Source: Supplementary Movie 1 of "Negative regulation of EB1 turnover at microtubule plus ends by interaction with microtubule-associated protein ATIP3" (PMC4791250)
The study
The authors work with cultured human cells and ask whether ATIP3, the product of the candidate tumour suppressor gene MTUS1, has any relationship with end-binding (EB) proteins, which mark the growing plus ends of microtubules. They use biochemistry, fixed-cell staining and live imaging.

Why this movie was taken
To view ATIP3 and an EB protein together in living cells. SV-MRC5 human lung fibroblasts, which have undetectable ATIP3 of their own, were co-transfected with EB3-GFP (left panel; reports growing microtubule ends) and mCherry-ATIP3 (right panel; reports where ATIP3 is). The panels show the same field side by side, in inverted grey: darker means more signal. Spinning disk confocal, 60x lens, stream mode with 500 ms exposure; a series of 100 images shown at 15 frames per second (this copy has 56 frames). No clock or scale bar is visible in the frames supplied.

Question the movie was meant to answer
Where is ATIP3 in a living cell, and how does its distribution over time compare with that of EB3?

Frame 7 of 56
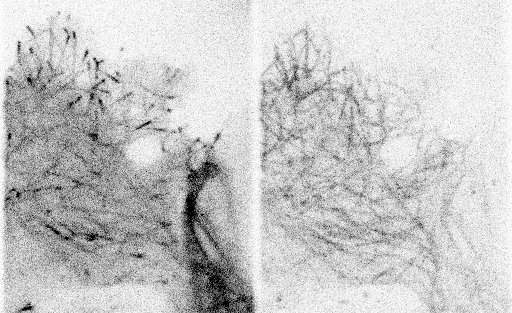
Microtubules in this fibroblast form a polarised scaffold, with plus ends that alternate between growth and shrinkage as they probe the cell edge. EB proteins are known to recognise the freshly added, GTP-like tubulin cap and to exchange rapidly there, so EB3-GFP forms a comet that lasts only while an end is growing. ATIP3 is a microtubule-associated protein, supplied here as mCherry-ATIP3 to cells with none detectable of their own. The movie tests whether it travels with growing ends, stays along the older lattice, or does both.

At this moment many microtubules are growing: EB3 forms short dashes, densest near the protruding margin and mostly aligned with its radial microtubules, over a haze of probably unbound, soluble EB3. ATIP3 instead decorates long, continuous filaments, a looser mesh near the margin and curved, roughly parallel arrays deeper in, so it lies mainly along the lattice. Its stretches could still include the tips, which one frame cannot settle. A neighbouring process is heavily loaded with EB3 but shows only faint ATIP3 filaments, probably a second cell with a different expression ratio. Both proteins are absent from a round region, perhaps a vacuole or a gap in the cell sheet. Growth direction must await later frames.

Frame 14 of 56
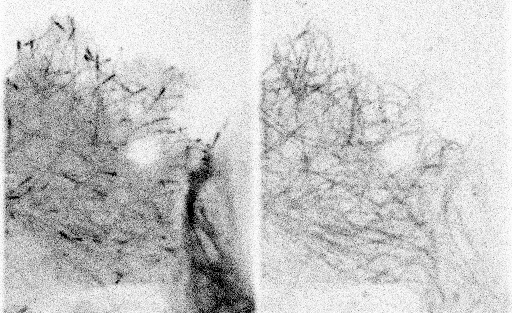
Microtubule growth sites turn over while the filaments that ATIP3 marks largely persist, the first evidence in time that the two proteins report different parts of the polymer. The EB3 dashes in the deep, parallel array fade, then fresh ones appear along nearly the same paths. This fits separate growing ends using a shared bundle, with each dash lost as its GTP-like cap is converted or growth pauses. In the protrusion, dashes at its base fade while others shift outward, so the number of growing ends stays about the same and growth is redistributed rather than reduced. Ends probably reach the edge and stall, though I cannot follow each one.

ATIP3 still runs as continuous filaments, with no dash moving alone. Its filaments at the margin look more curved than before, perhaps because microtubules buckle against the edge. Inward of the round gap, a persistent EB3 spot fades and a faint EB3 line remains where ATIP3 marks a strong filament, suggesting weak EB3 lattice binding, although channel bleed-through could mimic it. ATIP3 at growing tips is not excluded.

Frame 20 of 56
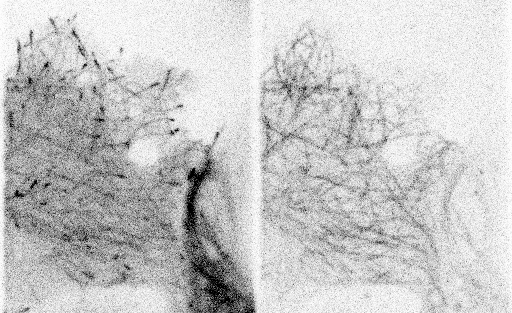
Growing ends now reach the cell edge and linger there, supporting the earlier guess of arrival followed by stalling. Above the round gap, EB3 gathers into compact spots at the outer ends of curved microtubules, and these hardly advance afterwards. Since EB3 normally leaves once growth stops, these ends are probably still adding tubulin slowly against the margin, or new ends are arriving at the same site. At the main protrusion, EB3 dashes string out along a shared radial track toward the edge, while deeper in, strong dashes fade and a few creep toward the neighbouring process.

ATIP3 again keeps the whole network marked, without isolated moving dashes. A diagonal ATIP3 filament below the gap becomes more continuous along a path where an EB3 streak had just faded. ATIP3 may be coating lattice laid down by that growing end, although a pre-existing microtubule coming into focus would look similar. Faint EB3 lines in the deep array fit weak lattice binding, but bleed-through remains possible.

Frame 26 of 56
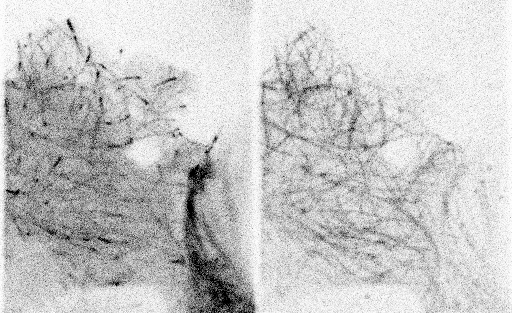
Growing ends are being lost from the main protrusion's far side faster than they are replaced: the short EB3 dashes there shrink to small, faint ones, while one strong comet climbs the flank nearer the gap, reaches the tip and stays there. Above the round gap, the edge spots mostly fade, so those stalled ends have probably paused or begun to shrink and lost their caps. Growth rises deeper in, where a diagonal EB3 dash emerges and strengthens, and dashes line up along the lower parallel bundle.

ATIP3 is essentially absent at the strong tip comet and along the track it climbed, so this growing end carries little or no ATIP3, favouring lattice binding elsewhere over tip tracking. Its filaments persist but bend, and the loop in the protrusion opens. The diagonal filament below the gap has lost its distinct upper part, so the earlier suggestion of fresh coating weakens; bending or focus change fits better. Faint EB3 lines still follow strong ATIP3 filaments. Since the strong comet leaves no trace with ATIP3, and a compact ATIP3 deposit deep in the cell has no consistent EB3 counterpart, bleed-through is unlikely and weak EB3 binding along the lattice is the better reading.

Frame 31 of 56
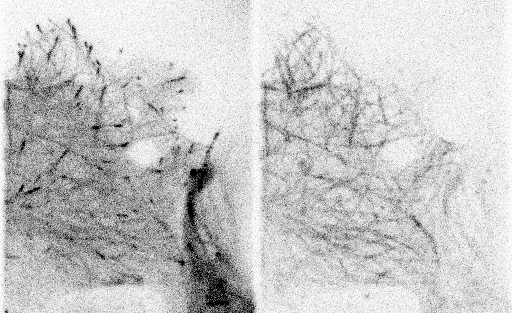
Microtubule growth has resumed in the main protrusion, so the loss I described at frame 26 was a temporary lull. New EB3 dashes appear on its far side and shift outward toward the edge, while others refill the radial track behind the tip comet, which lingers but weakens. Deeper in, the diagonal comet advances toward the margin and then slows, trailing a fainter EB3 line. More dashes gather behind it, so several ends probably share this route. Along the lower bundle the earlier dashes mostly fade, so growth has shifted between regions rather than rising everywhere.

ATIP3 forms no matching front at the diagonal comet and shows no clear filament along its trail. That argues against bleed-through for this EB3 line, which may be slow-fading tail signal or lattice binding. Elsewhere ATIP3 filaments persist and rearrange: the arch at the protrusion's base loses its curved continuation, and a filament in the deep array stands out more without a strong EB3 comet, fitting lattice-bound ATIP3, although bundling or focus could contribute.

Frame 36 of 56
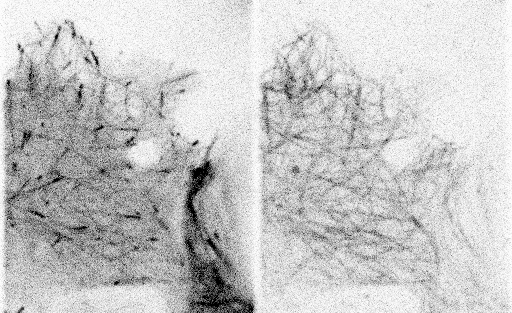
Microtubule growth picks up again in the lower parallel bundle, reversing the fade I noted at frame 31. Several EB3 comets strengthen there, and one lengthens and creeps toward the neighbouring process before slowing, as expected if new ends use older microtubules as tracks. Inside that process, a thick EB3 dash climbs toward its tip and lengthens, so the second cell's microtubules are growing too. On the protrusion's far flank a strong comet climbs steadily toward the tip. The ends gathered behind the diagonal comet mostly did not follow it: their EB3 extends along a shallower route while the diagonal fades, correcting my shared-track reading.

Above the round gap, one growing end pushes outward to the cell edge, leaving a long, thinning EB3 streak. A second comet forms nearby on a steep path, then holds almost still, probably pausing.

ATIP3 makes no matching front at these comets and is barely detectable along the outgoing streak, so some newly grown lattice carries little ATIP3. It still labels the continuous network, and strengthens where filaments cross at the protrusion's base, fitting rearranged or bundled lattice rather than tip tracking.

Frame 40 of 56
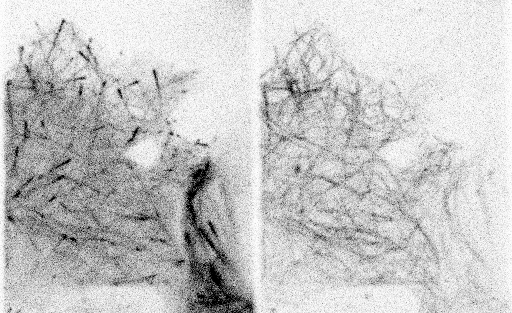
Several plus ends are now growing steadily outward. Above the round gap, the steep comet resumes after its pause, then advances in each frame and lengthens as it nears the cell edge. It moves about three times as far per frame as the comet on the protrusion's far flank. In reconstituted microtubules EB signal rises with assembly rate (PMC6398475), so fast growth could explain its length, though sliding of the whole microtubule may add to its speed. EB3 also builds on an end skirting the gap, and a fresh dash appears farther out. The far-flank comet reaches the protrusion's tip, by a different route from the comet that arrived at frame 26. A new end climbs the deep diagonal route beside a slower one, and in the neighbouring process the EB3 streaks stay long and thick.

ATIP3 makes no advancing front at the steep comet. On the far flank, however, an ATIP3 filament now extends along the route that comet has just travelled, so ATIP3 probably occupies new lattice there soon after the end passes. ATIP3 is strongest where filaments cross at the protrusion's base, as it has been from the start; one slow EB3 comet overlaps part of it, so overlap or bundling is likely.

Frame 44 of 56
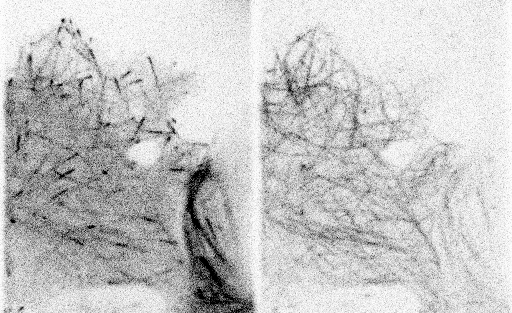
Several growing ends finish their run to the cell edge, and the steady outward growth I described at frame 40 slows. Above the round gap, the steep EB3 comet covers most of its distance early, then holds at the margin and weakens, probably because resistance there slows tubulin addition and its cap shrinks. A second end starts beside the gap and extends toward the edge, where other EB3-marked ends gather. In the main protrusion the far-flank streak thins, leaving compact spots near the tip. Deeper ends continue slowly, and in the neighbouring process a very thick EB3 streak lengthens toward its tip.

ATIP3 behaves differently at two routes. On the protrusion's far flank its filament runs from the base nearly to the tip behind the finished comet, with EB3 beyond it, so it marks the shaft rather than the end. Along the steep comet's path no filament appears, so that lattice is coated sparsely or below detection. ATIP3 also strengthens slightly along parallel filaments in the lower bundle and a long filament behind the protrusion, where EB3 is weak. Bundling or focus could contribute, but lattice binding remains the best fit.

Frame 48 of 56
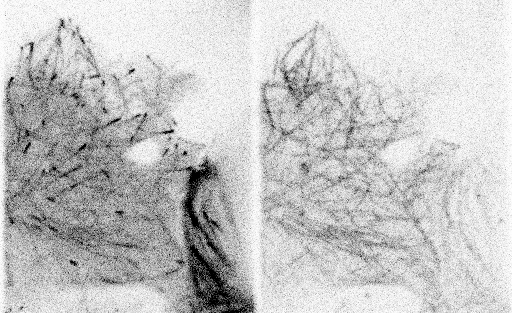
Growing ends continue to relay toward the edge, but growth fades along much of the lower bundle. Above the round gap, the steep EB3 comet's long tail fades and its front dims, leaving a compact spot at the margin, so that end has probably slowed sharply without losing its cap altogether. A neighbouring end pushes to the edge and becomes brightest at its tip, and another advances behind it. On the protrusion's far flank, an EB3 dash also moves outward. In the lower bundle, most comets thin into faint lines, while compact spots appear nearby; these may be new growing ends or ends entering focus. The thick EB3 streak in the neighbouring process continues to lengthen.

ATIP3 filaments in the protrusion straighten into spokes that converge on its tip, where EB3 spots sit at their outer ends: ATIP3 on the shafts, EB3 at the ends. Meanwhile a long ATIP3 filament crossing the protrusion's base keeps fading along much of its length. Shrinkage could have removed the lattice with its bound ATIP3, although the lack of a clear retreat from one end also fits sideways movement or loss of focus. ATIP3 binding therefore need not mean that every microtubule persists.

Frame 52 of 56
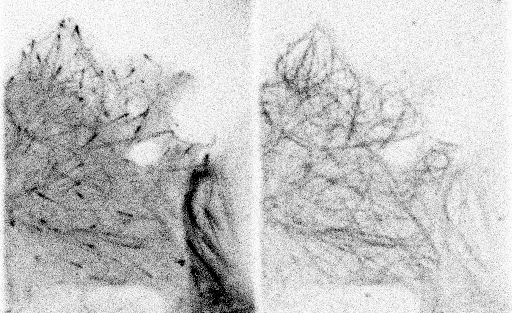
Compact EB3 spots deep in the cell prove to be growing ends: one lengthens into a dash, creeps toward the neighbouring process, then dims, favouring growth over a simple focus change for that spot. The lower-bundle comet also edges forward before thinning into a line, while a diagonal comet advances toward the margin, slows and weakens. At the margin above the gap, the steep microtubule's EB3 spot brightens again and creeps along the edge, so this end resumes slow growth there. The later edge comet instead holds and loses its strong EB3 front, probably as its cap shrinks.

ATIP3 marks a faint filament near that later comet's approach, without a leading bright tip. A similar filament lay along this margin earlier, so it is weak evidence for fresh coating. Along the protrusion's far flank, ATIP3 is now stronger on the route taken by the earlier comet, while the steep microtubule's path still shows none. Microtubules in the same cell therefore differ in how much ATIP3 they carry. ATIP3 filaments in the protrusion also bow outward, and a small loop becomes distinct beside the gap. These curves probably reflect bending or buckling, while lattice binding remains ATIP3's dominant pattern.

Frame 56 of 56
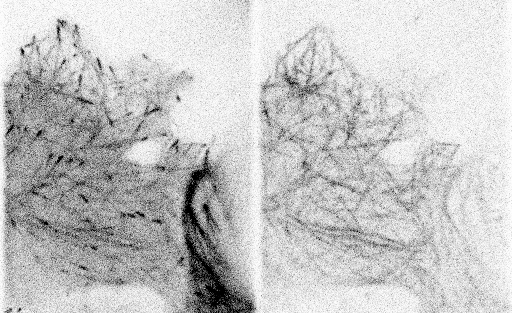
Growth sites shift again while the ATIP3-marked network stays in place. Deep in the cell, a group of parallel EB3 dashes emerges and strengthens, and two ends aimed at the neighbouring process form a short chain and creep toward it. A new comet also strengthens beside the round gap. The diagonal comet, by contrast, holds almost still and then largely fades, probably as its cap is lost, and EB3 thins along the lower bundle.

ATIP3 persists there as two clear parallel filaments and forms no comparable chain or leading spots at the new deep ends. It stays dense where filaments cross at the protrusion's base, but no longer at its strongest, so this is a standing crossing or bundle rather than growing recruitment. The loop beside the gap opens into straighter filaments, so it was a transient bend or crossing.

Across the movie, EB3 reports brief growth, whereas ATIP3 mainly marks longer-lived lattice: where a growing end enters ground without ATIP3, ATIP3 signal tends to appear with it and then stay, while EB3 moves on. A small ATIP3 contribution at growing tips, or a direct interaction with EB proteins, cannot be excluded from these images.

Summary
Microtubules in this fibroblast form a persistent but flexible scaffold, renewed by brief growth at scattered plus ends. EB3 is known to bind the GTP-like cap of a growing end, so each comet lasts only while that end grows. ATIP3 instead marks long filaments, and therefore mainly the lattice. Times are frame numbers: live imaging starts at frame 7, and each frame shown is every second image of the 100-image series, so real intervals are not certain.

At frame 7, EB3 dashes crowd the protrusion while ATIP3 already outlines the network and is densest at the protrusion's base. By frame 26, growth on the protrusion's far side has dwindled, although one strong comet holds at the tip. Growth resumes there by frame 31, and a far-flank comet climbs to the tip by frame 40. Growth strengthens in the lower bundle by frame 36, and thick EB3 streaks extend along the neighbouring process from about then. From frames 40 to 48, ends above the round gap reach the cell edge and linger; one dims there and then brightens again. By frame 56, new growth appears deeper in, and the gap has narrowed by about a third. ATIP3-marked filaments meanwhile bend, occasionally disappear and straighten into spokes toward the protrusion's tip, but the network as a whole persists.

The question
ATIP3 lies mainly along the microtubule lattice in this living cell, and its pattern changes more slowly than EB3's. Ten frames on, about 30% of the sites richest in ATIP3 are still among the richest, against 18% for EB3. The strong tip comet at frame 26 and the steep comet at frames 36–44 carry almost no ATIP3. Averaged over tracked ends entering ground without ATIP3, ATIP3 rises as the EB3 comet arrives and mostly remains ten frames later, while EB3 spikes and falls to about a fifth. ATIP3 therefore shows no comet of its own. Cells stably expressing moderate GFP-ATIP3, in a companion movie, also show filaments rather than comets.

Bleed-through is unlikely to explain the overlap: strong comets can lack ATIP3, and a compact ATIP3 deposit lacks consistent EB3 signal. Faint EB3 lines on ATIP3 filaments are therefore probably weak lattice binding. The answer is clear for the dominant distribution. A slight ATIP3 signal at tips is not excluded, and overlap cannot show whether ATIP3 and EB proteins interact; biochemical work elsewhere reports a cytosolic complex with EB1 that limits EB1 turnover at ends (PMC8147298).

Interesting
1. New lattice is coated unevenly. On average ATIP3 appears with the passing end, with no clear delay, and on the protrusion's far flank it fills the route of the frame 26–42 comet. Yet the opposite flank's track and the steep path above the gap stay almost free of it. Confidence is moderate, because thin regions may fall below detection. Lattice age, modification or a competing protein could decide this; two-colour TIRF with labelled tubulin and staining for tubulin modifications would test it.

2. ATIP3 is enriched about twofold at the protrusion's base from the first live frame, strongest around frames 33–45 and easing later, and the lower bundle resolves into two strong filaments late. ATIP3 might favour or promote bundles, or overlap may simply add signal. I am confident of the enrichment but not its cause. Comparing ATIP3 with tubulin signal, and testing purified ATIP3 on microtubules, would separate these.

3. The neighbouring process carries dense, fibrous EB3 and faint ATIP3 throughout, and its EB3 streaks are long and thick. High EB3 may spill onto the lattice, perhaps limiting ATIP3 binding, or the cells may just express different amounts. In axons, Tau outcompetes Eb1 along the lattice (PMC8284659), so competition is plausible, but my confidence is low. Titrating EB3 at fixed ATIP3 levels would test it.

